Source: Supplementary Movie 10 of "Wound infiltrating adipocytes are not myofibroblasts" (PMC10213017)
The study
The authors compare adipocytes and fibroblasts after skin injury in mice, using lineage tracing, live imaging, transcriptomics and transplantation. Explants are 2 mm punches of newborn mouse back skin, cut to below the panniculus carnosus muscle and kept in culture as a model of wounding and scarring.

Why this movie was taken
It is one of a set tracking either cell type early or late in culture. This one shows an En1Cre;R26LSL-H2B-mCherry explant on day 4 (listed as 96 h to 120 h). Red is nuclear mCherry in En1-lineage cells, mainly dermal fibroblasts. Small pale dots are probably the software's spot detections. Coloured lines are automated tracks, with colour giving time (blue early, red late); tails probably show only recent positions. Live 3D multiphoton imaging, single panel. The authors call the explant centre the scar region. 51 frames; the printed clock runs from 0:00:00 to 14:42:26, about 18 min per frame (methods state 15 min). Scale bar 100 µm.

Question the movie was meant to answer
How do fibroblast-lineage cells move in the explant at this stage, in speed, in direction and relative to their neighbours?

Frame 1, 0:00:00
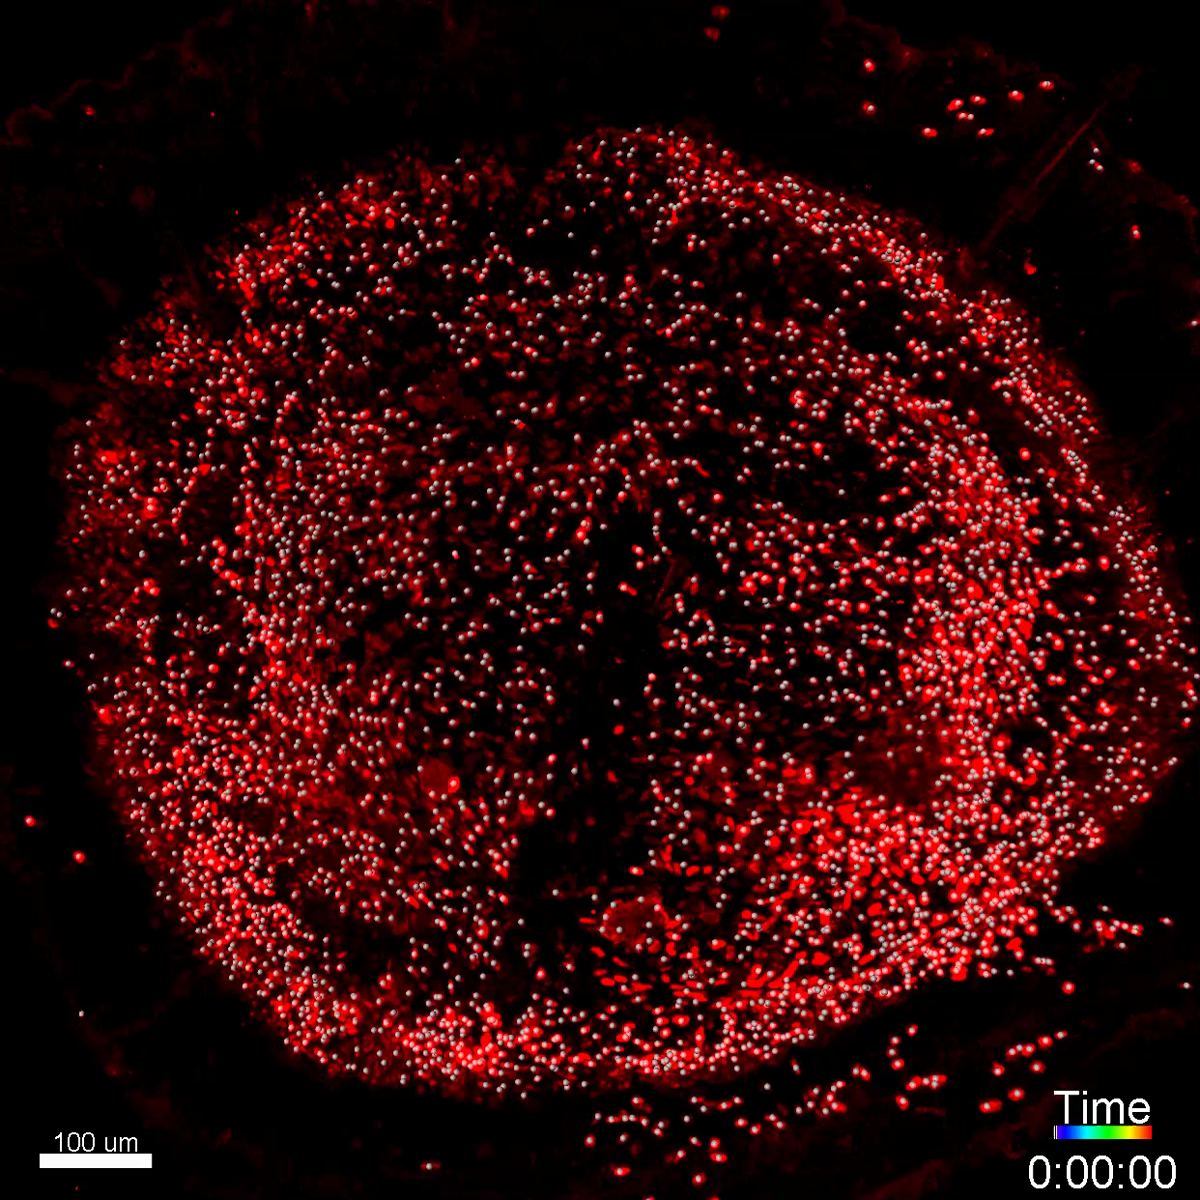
This is a living piece of newborn back skin on its fourth day of scarring in culture, and its H2B-mCherry-labelled cells are En1-lineage, mainly dermal fibroblasts. In other work on mouse back skin, this lineage deposits most of the scar collagen. After injury such fibroblasts crawl on matrix, pull on it through actomyosin and integrins, and can couple to one another through adhesions, so they may travel singly or as a sheet. Only their nuclei are visible here; matrix, adipocytes, epithelium and En1-negative fibroblasts are unlabelled. Tracking the nuclei will test whether the cells are fast or slow, directed or wandering, and coordinated with their neighbours.

At the start, the lineage populates the whole explant but unevenly. Fibroblasts crowd along much of the margin and in a thick band inside one flank, while the centre, the authors' scar region, is sparser, with a nearly empty cleft. Near the crowded lower margin, many nuclei are elongated along the edge, which suggests cells aligned with tensed matrix. The tissue spans about 1 mm, against a 2 mm punch, so it has probably contracted already, although curling could contribute. Scattered nuclei beyond the margin are probably emigrated cells. With no tracks yet, direction and speed remain unknown.

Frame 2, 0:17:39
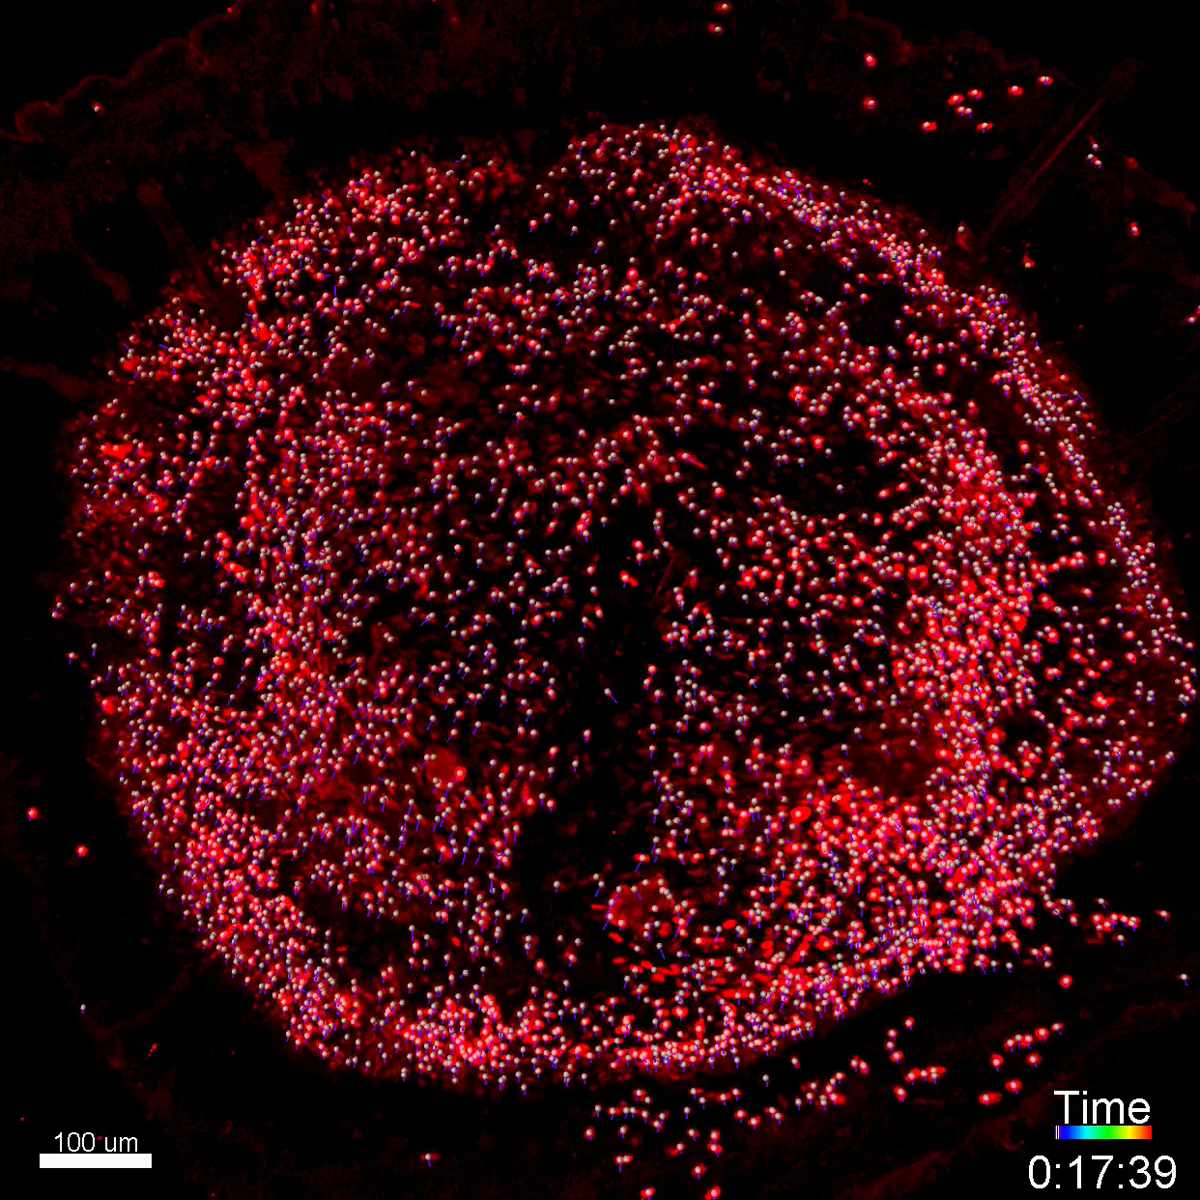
The fibroblasts of the two flanks have begun to converge, each band moving as a group on its neighbours' heading. The visible tracks hide this, because most of their length is not biological: scattered cells outside the explant, on opposite sides, all shift about 7 µm together, so the field has drifted. Net of that, the lower margin has hardly moved, while the inner flank bands have gone about 5-6 µm toward the cleft.

Two rounded, diffusely labelled masses beside the cleft move with the cells around them. One goes about 7 µm toward the cleft; the other, beside its lower end, goes about 11 µm along and away from it, the fastest motion here at roughly 30-35 µm/h. Fibroblasts this closely matched are probably being carried with their matrix more than crawling independently. Actomyosin pulling on shared matrix could produce it, but so could settling or curling as imaging starts. The general brightening is too fast and widespread to mean new cells. One interval cannot establish persistence.

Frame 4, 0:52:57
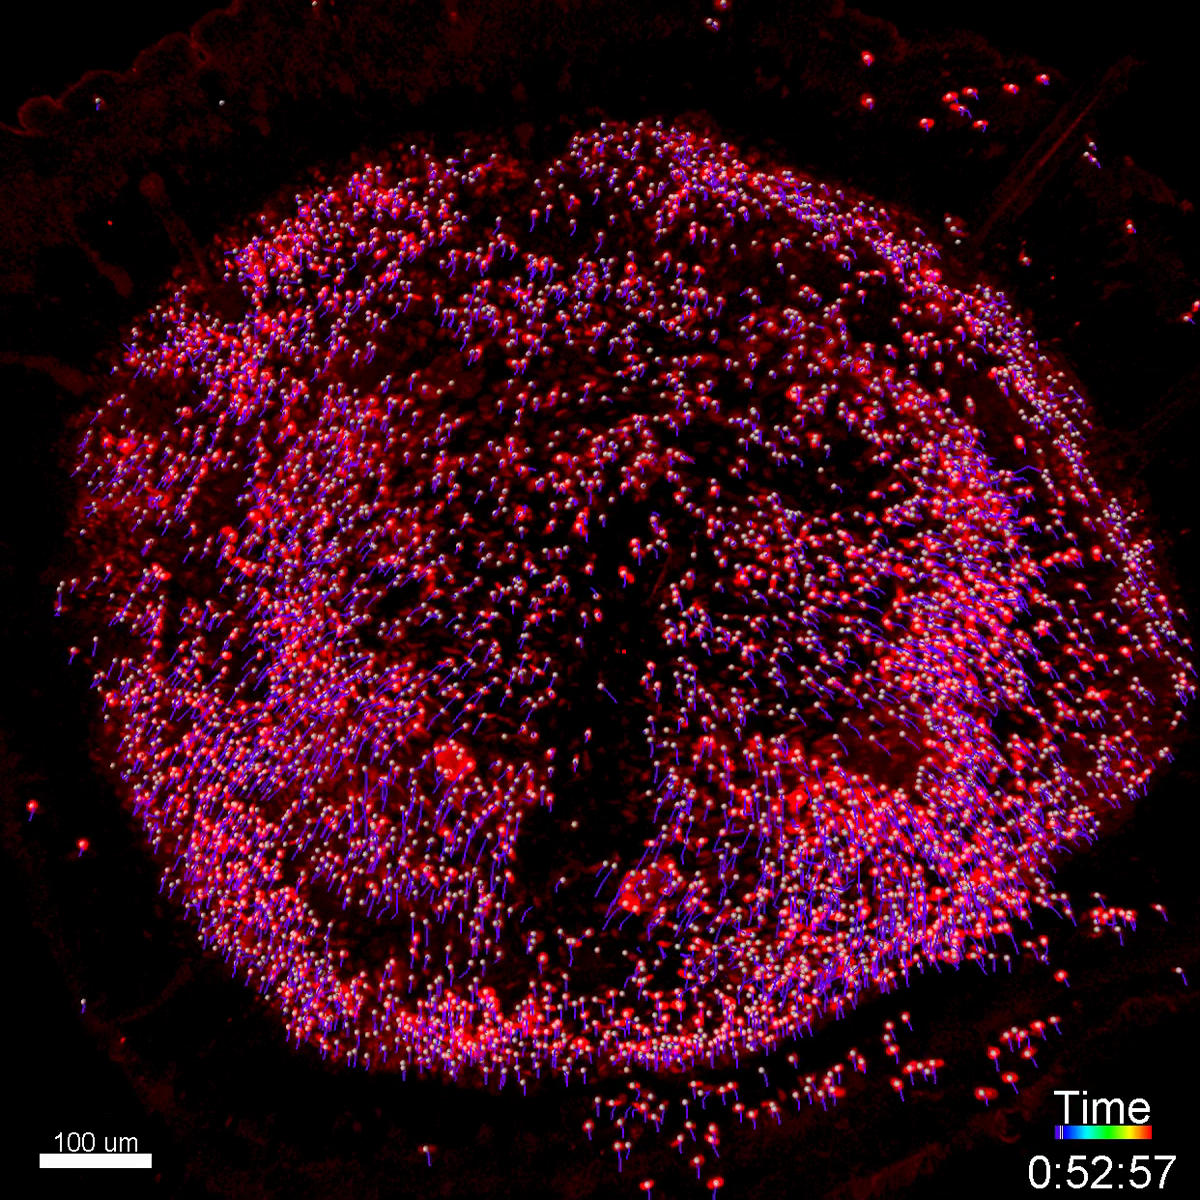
The fibroblasts of both flanks have kept converging for nearly an hour, so the motion is becoming persistent. Since the last note each band has moved about another 9-11 µm toward the cleft, 15-20 µm/h, with headings that match their neighbours' and change gradually around the explant. Tissue in the lower part of one flank heads instead along and slightly away from the cleft, and the mass beside the lower cleft goes with it, about 17 µm in 35 minutes. Its partner moves about 11 µm toward the cleft.

The long parallel tracks at the lower margin mislead: cells outside the explant drifted another 7 µm, and net of that this rim moved only about 2 µm. The opposite margin moved inward by a similar small amount. Contraction therefore acts mainly across the explant, flank to flank. The converging directions argue against simple sliding of the whole piece, though curling remains possible. Fibroblasts are probably travelling as a mechanically linked sheet, through shared matrix or cell-cell adhesions; the tracks cannot separate active crawling from being pulled.

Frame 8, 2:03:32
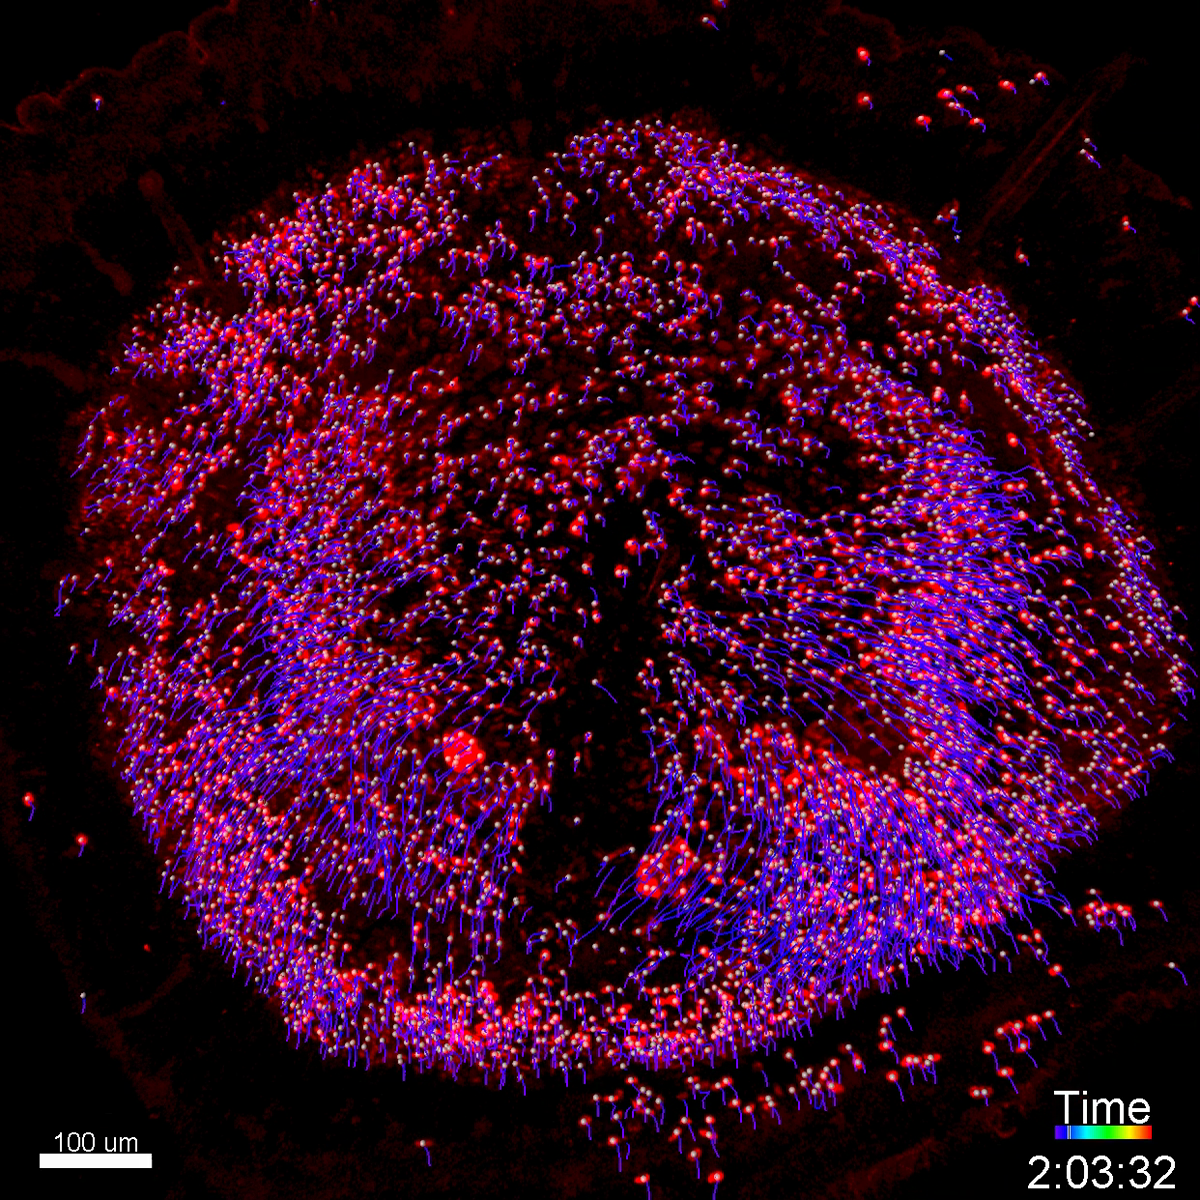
Fibroblasts in both flanks have now kept converging for two hours, so their motion is persistent, though slower than at first. The flank bands move about 11 µm/h, down from 15-20, and the distance between them has shrunk from about 620 to 570 µm. In one lower flank the tracks bend together into smooth curves; the longest span 50-60 µm, but nearly 20 µm of each is drift. Net speeds there are mostly about 10-15 µm/h since the start, and up to about 24 µm/h beside the lower cleft. Cells outside the explant moved about 6 µm over this longer interval, now sideways as well as inward, which explains many small hooks in the tracks.

The explant is not shrinking uniformly. Fibroblasts inside the margin outpace those in the rim, and many bordering the upper cleft move little, so tissue is probably compacting between flank and centre. The cleft remains open. The two masses moved about 12 and 22 µm in 70 minutes, slower than before, still with their surroundings. Graded, neighbour-matched motion fits contraction through shared matrix or cell-cell adhesions, although collective crawling or inward folding could look similar.

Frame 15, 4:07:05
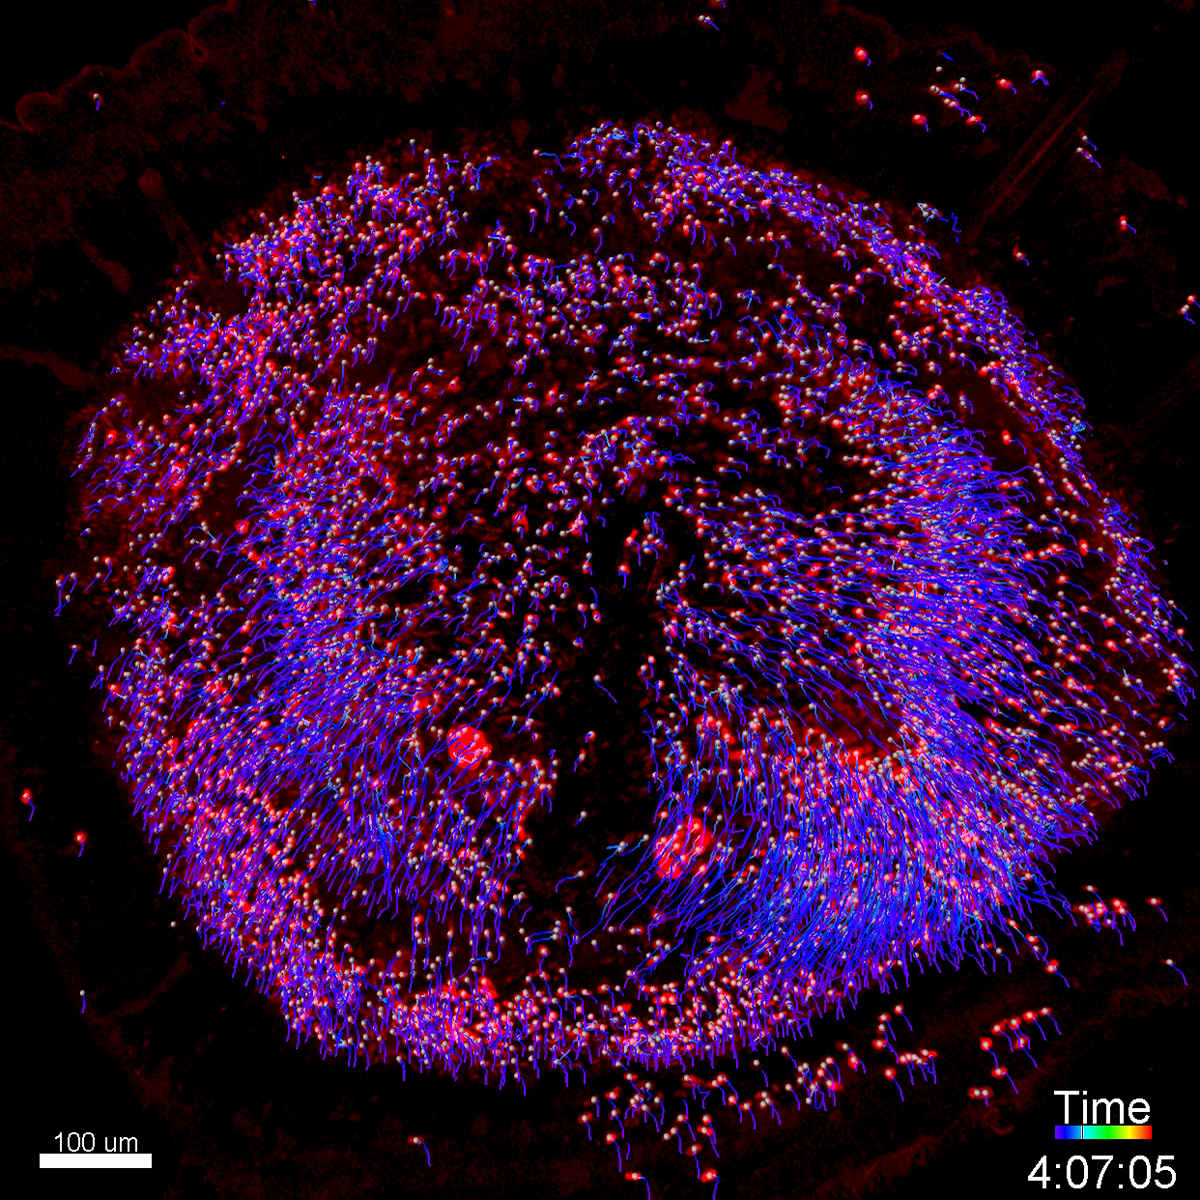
The fibroblast sheet slows over most of the explant, but one lower flank surges first. In the flank bands the inward pace falls to about 3-5 µm/h. In that lower flank, cells near the margin speed up to roughly 15-20 µm/h at about 2.5 h, then drop to about 5 by now; the fastest tissue travelled 25-28 µm, and neighbours kept a nearly identical heading. The margin beside it drew inward too. A flank yielding to accumulated pull, or its edge peeling from the dish, could give such a burst.

Cells outside the explant drifted only about 4 µm, mostly early. Most of the rim moved at 1-2 µm/h, so elsewhere tissue is redistributed inside a nearly fixed outline. The flow aims at tissue between flank and cleft: lower-flank cells and the mass beside the lower cleft (about 24 µm) head up along the cleft and away from it, while upper-flank cells come the other way. Its partner moved about 9 µm toward the cleft, which stays open. The general slowing could mean compacted matrix is resisting actomyosin pull, or that early settling or curling is dying away.

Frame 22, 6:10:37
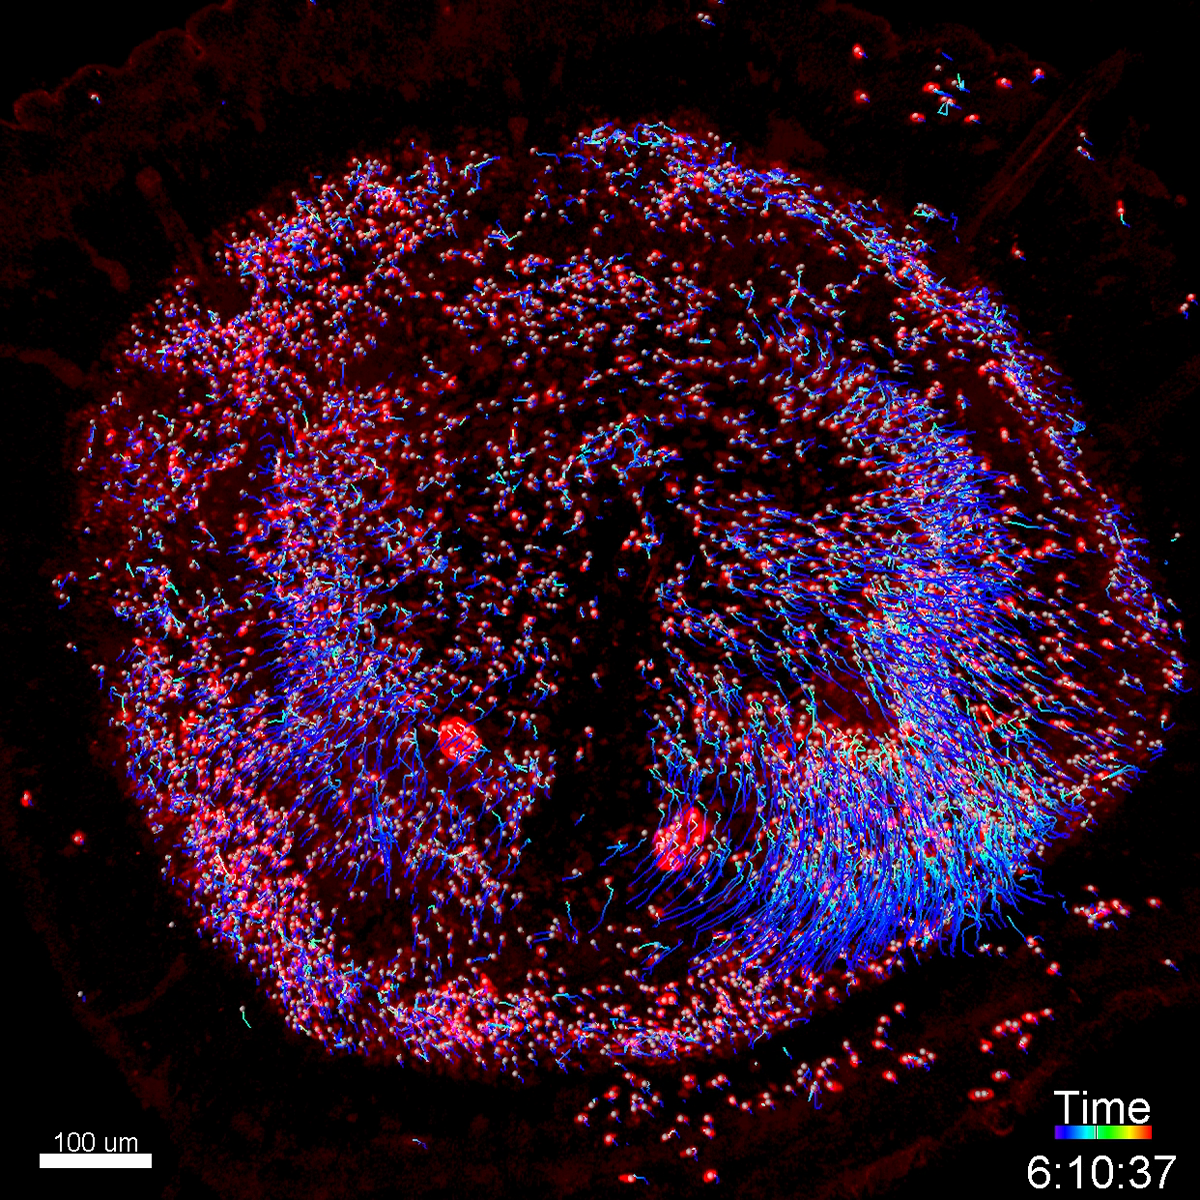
The fibroblast sheet has largely stopped converging, and the partner mass has turned back. Having moved toward the cleft for four hours, it now goes about 9-10 µm the other way and upward, and cells around it shift about 3 µm in the same sense. The mass beside the lower cleft moved about 7 µm along the cleft, against 24 before. The distance between the flanks has stayed near 560 µm since 4 h, and most cells netted only about 1 µm/h. Cells outside the explant barely moved, so little of this is drift.

Shared headings have been lost across most of the explant, where short tracks now point in mixed directions. The oldest tail segments have dropped off, exposing how little these cells have moved; the shortening itself is not an event. Tissue between the lower flank and the cleft still flows together toward the gap in the flank, at about 3 µm/h. Individual crawling may be showing through as shared motion weakens, although tracking errors among crowded nuclei look the same. The cleft remains open. Contraction against stiffening matrix would explain the stall, but so would completed curling or settling; the reversal suggests some recoil or a pull within that flank.

